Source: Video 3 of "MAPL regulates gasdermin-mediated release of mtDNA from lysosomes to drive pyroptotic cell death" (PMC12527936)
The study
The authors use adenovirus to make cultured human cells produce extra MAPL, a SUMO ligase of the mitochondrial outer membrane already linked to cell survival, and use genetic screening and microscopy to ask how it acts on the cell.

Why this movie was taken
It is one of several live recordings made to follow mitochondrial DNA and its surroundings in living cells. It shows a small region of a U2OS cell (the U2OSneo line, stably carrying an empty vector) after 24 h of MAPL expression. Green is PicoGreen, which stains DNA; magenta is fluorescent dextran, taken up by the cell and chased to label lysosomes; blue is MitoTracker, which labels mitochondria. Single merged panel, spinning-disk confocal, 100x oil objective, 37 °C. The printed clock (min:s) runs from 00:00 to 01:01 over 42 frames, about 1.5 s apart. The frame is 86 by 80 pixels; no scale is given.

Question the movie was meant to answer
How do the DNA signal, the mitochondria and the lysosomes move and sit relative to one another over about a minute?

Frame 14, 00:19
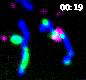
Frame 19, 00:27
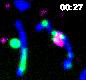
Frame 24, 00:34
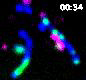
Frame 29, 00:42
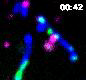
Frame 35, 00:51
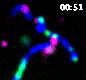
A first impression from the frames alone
One of two docked lysosomes carries its own DNA signal and takes it away, while a dextran-bright partner has almost none. Seen: from 00:21 a PicoGreen spot separate from both nearby nucleoids lies within dextran, off the tubule axis. It moves with the far lysosome and is still present at 00:52-00:54, when that lysosome is clear of mitochondria. The partner lysosome and the one on the curved mitochondrion have very little PicoGreen, which argues against spillover. Known: lysosomes can receive mitochondrial DNA by mitophagy, vesicles or endosomal routes. Inference: neighbouring lysosomes differ in DNA cargo, and this one loaded before or at docking. PicoGreen cannot show that the DNA is mitochondrial or inside the lumen.

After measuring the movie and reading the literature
DNA-carrying lysosome docks beside a DNA-poor one
In one recorded pair, two lysosomes sit side by side on a mitochondrion but only one carries a clear DNA spot and leaves with it; the spot appears in the same frame as a second lysosome, so it may have come in already loaded, though a quick pick-up on the spot cannot be excluded.

This movie alone cannot say whether the DNA is mitochondrial, whether it is inside the lysosome, or which lysosome is which at the moment the spot appears. Those tests need other recordings.

What is seen, in 1 of 1 pair: two dextran-filled lysosomes share a stretch of mitochondrion and carry unequal DNA signal. From 00:21 a third PicoGreen spot is resolved beside two nucleoids, within dextran and with no detectable MitoTracker excess. It follows one lysosome for about 30 s and is still there when that lysosome stands clear of mitochondria at 00:52-00:54. At 00:55 only weak, displaced green remains, which fits channel lag. Spillover cannot make the spot: equally bright dextran elsewhere has green near 16, the loaded lysosome 178-195 early and 105 on leaving. The partner has 36-41 beside a nucleoid, and 92-112 earlier where nucleoids probably overlap it. Video 2, the only other dextran movie, also has unequal neighbours.

What is inferred: when the DNA was loaded. Between 00:18 and 00:19 the dextran doubles, so a second lysosome has come into view, and regional green rises in the same frame. Neither nucleoid loses a matching amount. The simplest reading is that the newcomer brought DNA with it. Several measurements go the other way: the rise is 4.9k against a spot of about 7k, the far nucleoid is about 1k lower, regional green was as high at 00:13, and both dextran peaks at 00:19 lie equally far from the earlier single one. The spot first appears touching a nucleoid, at 1.5 s per frame, in a clipped display. I put pre-loading at about 55%.

The paper already shows the main point. Fig. 4e is this movie; its legend says lysosomes move away with DNA. Fig. 4d marks a DNA-negative lysosome and Fig. 4c plots about 12% positive. Unequal cargo is therefore not new. What differs is origin: the paper presents direct transfer, with removal at 27-30 s. Yet the spot is already in the panel marked 27 s, which matches the frame stamped 00:21, and the panel before it matches 00:18. The frame between is not shown. So this single example does not by itself demonstrate transfer, nor does it exclude a fast one. Direct handover of mtDNA to nearby vesicles is supported in other settings.

The spot also dims by about 37% while a nucleoid loses about 16%; digestion, quenching and focus all remain possible, untested.

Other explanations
1. Fast transfer from the mitochondrion at 00:18-00:21 (the paper's reading). For: nucleoid contact in frames 12-15, and a shortfall of 1-2k in the green balance that a nucleoid could have supplied. Against: both nucleoids stay and keep most of their flux. This includes the version in which the first lysosome, DNA-poor before docking (green/red 0.10-0.12, frames 1-3), gained the DNA and the newcomer is the empty partner; tracking cannot rule it out. About 35%.
2. DNA above or below the lysosome in z. Co-movement for over 20 frames and departure clear of mitochondria make it unlikely; about 7%. Extended Data Fig. 4b shows luminal PicoGreen in other lysosomes.
3. Dextran bleed-through, chroma subsampling or compression. Equally red lysosomes give green 16.5 against 178-195; under 2%.
4. Non-mitochondrial DNA. Untested.

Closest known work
Nearest: PMC12527936 (source, opened): same event, and DNA-positive and -negative lysosomes reported. Left as new: only the reading, untested, that this spot came in with a lysosome rather than being removed from the mitochondrion during docking.
PMC11970507 (opened, passages): electron tomography supports direct mtDNA transfer to a nearby recycling vesicle under replication stress; no paired-lysosome comparison in passages read.
PMC9640553 (opened, passages): damaged nucleoids go to VPS35 endosomes and lysosomes, there reported as independent of MAPL.
PMC7616637 (opened, passages): apposed lysosomes take up inner-membrane vesicles, a proportion with mtDNA; about uptake, not pre-loaded arrival.
PMC10209153 (abstract only): mtDNA builds up in lysosomes without PLD3.

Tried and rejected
Dextran spillover (equally red lysosomes lack green). Mitochondrion under the spot (blue minus red about 0 from frame 15). Frame-38 signal loss read as release: weak green lies ahead of the dextran, fitting channel lag; a similar split is visible in Video 2 frame 22. Dimming after frame 23 read as DNA digestion: bleaching matches only part, but focus, quenching and clipping are not separable. Partner green of 92-112 in frames 20-22 read as cargo: probably overlap with nearby nucleoids, as it is 36-41 when clearer. A general rule that nucleoid contact does not load lysosomes: dropped, one pair only. One script returned nothing and was rerun.

